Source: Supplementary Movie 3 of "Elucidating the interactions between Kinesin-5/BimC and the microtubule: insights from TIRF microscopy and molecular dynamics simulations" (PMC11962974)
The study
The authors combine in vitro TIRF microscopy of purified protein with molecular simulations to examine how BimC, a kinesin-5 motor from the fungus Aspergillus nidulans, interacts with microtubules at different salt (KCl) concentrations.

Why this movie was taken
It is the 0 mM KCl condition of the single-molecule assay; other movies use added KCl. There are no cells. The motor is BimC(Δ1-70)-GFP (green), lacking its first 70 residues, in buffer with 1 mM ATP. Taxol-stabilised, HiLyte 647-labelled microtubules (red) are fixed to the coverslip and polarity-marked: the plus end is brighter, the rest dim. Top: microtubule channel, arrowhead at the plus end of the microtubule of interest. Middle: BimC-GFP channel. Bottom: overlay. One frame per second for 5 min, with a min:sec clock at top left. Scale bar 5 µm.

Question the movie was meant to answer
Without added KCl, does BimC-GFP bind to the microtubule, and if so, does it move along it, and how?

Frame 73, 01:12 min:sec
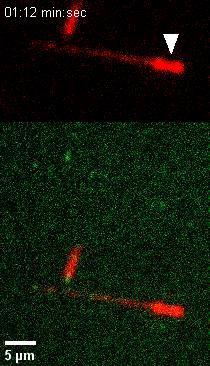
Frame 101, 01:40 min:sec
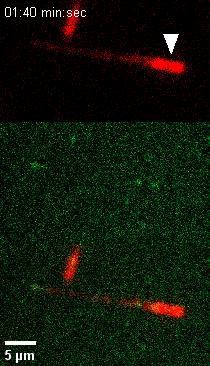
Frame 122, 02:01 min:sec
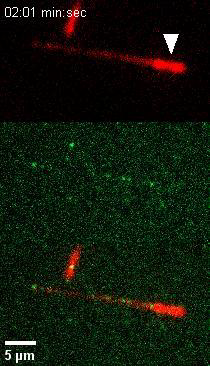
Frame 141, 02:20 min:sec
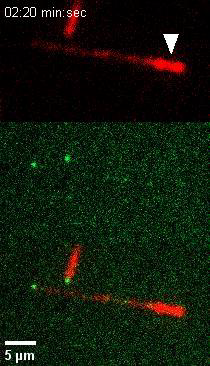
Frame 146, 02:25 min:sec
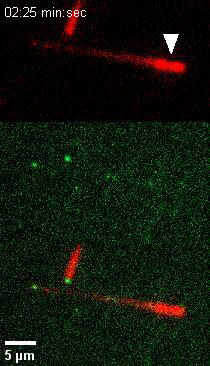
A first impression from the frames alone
The end favoured on the neighbour could be a plus end, which would make BimC bidirectional in one field. Seen: the visible part of the neighbour is about as bright as the plus-end segment of the long microtubule, and its only visible end is bright to the tip. Motors repeatedly walk toward that end (1:00-1:10, 1:29-2:14, 4:04-4:15). The notes call it a probable minus end because of the direction of travel, which is circular. Inference: if the labelling rule (bright means plus) holds here, these are plus-end-directed runs at the same time as minus-end runs on the other track. A uniformly bright, unmarked microtubule would remove the conflict. The end retention matches the minus end of the marked track, which favours the notes' reading.

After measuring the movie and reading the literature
Motors walk toward a bright, supposedly plus end
On a second microtubule in the same field the fungal motor BimC walks almost only toward the brightly labelled end (13 of 14 run segments), opposite to the one the authors analysed (45 of 49 away from it); nobody measured which way that second microtubule points, and a bright label on its wrong end or on both ends is likelier than a reversing motor.

What cannot be tested comes first: the neighbour's polarity was never measured, its other end lies outside the frame, and only one 0 mM movie exists. So this is one odd filament beside one marked filament.

What is seen is firm. On the neighbour, 13 of 14 run segments go toward its free bright end; on the marked microtubule 45 of 49 go toward the dim minus end. At a stricter score the counts are 9 of 9 and 29 of 31, with none on four background lines. An independent direction score gives +3.6 and -3.5 against a shuffled spread of 0.33, holding in each third of the movie and in all six length-matched windows of the long track. Guided speeds are 0.15-0.56 um/s on the neighbour.

The neighbour is not uniformly bright in view: red falls to a quarter of its maximum at the frame edge, leaving a bright stretch of 4.7 um against 4.4 um for the marked cap. By the label rule its free end would be plus, so the conflict the first reader suspected is plausible. But the width of that fall (4.9 px) is not clearly different from the free tip (4.0 px), so an unmarked filament that tilts or ends just outside remains possible at about 10%.

The best explanation, at about 70%, is a bright segment on the wrong end or on both ends. Each filament has one dominant direction, whereas a switching kinesin-5 such as Cin8 at low ionic strength shows both directions under one condition. Correct labelling is known to be difficult with NEM-tubulin, the method used here. Motors also collect at the neighbour's free end (38% of frames), as at the marked minus end (64%) and not at the marked plus tip (7%), although a shaft point sampled on the long track reaches 34%.

True plus-end runs keep about 20%. Two strong segments on the marked track go the other way; one, visible unremarked in Fig. 1C, is two blinking, merging spots, the other lies between stationary spots. Speed does not help, since slow runs occur on both tracks.

The paper reports only minus-end motion and does not analyse the neighbour; its salt movies show no directional traffic. The uncropped field and a kinesin-1 reference on the same filament would settle it.

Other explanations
1. Correctly marked neighbour, so plus-end runs in the same field as minus-end runs. About 20%. FOR: dim-to-bright profile ending bright at the tip; Cin8 switches at low ionic strength, Kip1 and Cut7 also switch; counter-direction segments on the marked track, 4 of 49 (2 of 31 at the stricter score). AGAINST: a switching motor should mix directions on one track, and here each filament has one dominant direction. Of the two strong counter-direction segments, the first (0:36-0:45) is two blinking, merging spots and the second (frame 90) lies between two stationary spots in the kymograph.
2. Unmarked bright filament, with the dimming due to tilt or to its other end just outside the frame. About 10%, raised after the width fit. FOR: the inner fall (4.9+-0.5 px) is not clearly wider than the free tip (4.0+-0.4). AGAINST: fitted floor 57 against 12; motor tracks start at the frame edge, so lattice reaches it; the listed bright mix has no biotin-tubulin to tether such a filament (inference). If true, there is no polarity conflict at all.
3. Noise, drift, splicing. Below 1%: background lines give 0 segments at score >=8, asymmetry exceeds 10 shuffled SD, filament position and profile stable over six blocks.

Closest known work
Nearest: PMC4877575 (Cin8, opened passages): a kinesin-5 moving both ways on polarity-marked microtubules at low ionic strength. Same: kinesin-5, low salt, marked tracks. Different: there both directions occur under one condition; here each filament has one dominant direction. What would be left as new: plus-end runs by BimC, not shown here.
PMC11588424 (opened passages): NEM marking hard to get right at a high percentage; supports the label explanation.
PMC11962974 (source, opened): only minus-end runs reported.
PMC5216134 (KlpA, opened passages): same labelling recipe, checked there by kinesin-1 gliding; a bidirectional kinesin-14.
PMC8232732 (review, opened passages): Cin8, Kip1, Cut7 bidirectional; no direction for BimC in the passages returned.
PMC5685778 (abstract only): Cin8 ensembles pull both ways.

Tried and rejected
First run detector counted stationary spots as diagonals (neighbour 21 toward, 11 away; long 19 and 80); replaced by one with mirror-line and vertical-line rejection. An earlier version returned no output. At its loosest score (5) the new detector gives neighbour 16 toward and 4 away, long 7 and 58, background 19 in total, so that level is noisy. My earlier claim that the neighbour's inner fall is clearly wider than its free tip did not survive the fit and is withdrawn. Speed as a polarity test failed: slow runs also occur near the bright part of the long track. A hidden dim tail beyond the bright tip: shoulder weak in the red-only panel; not supported, not excluded.

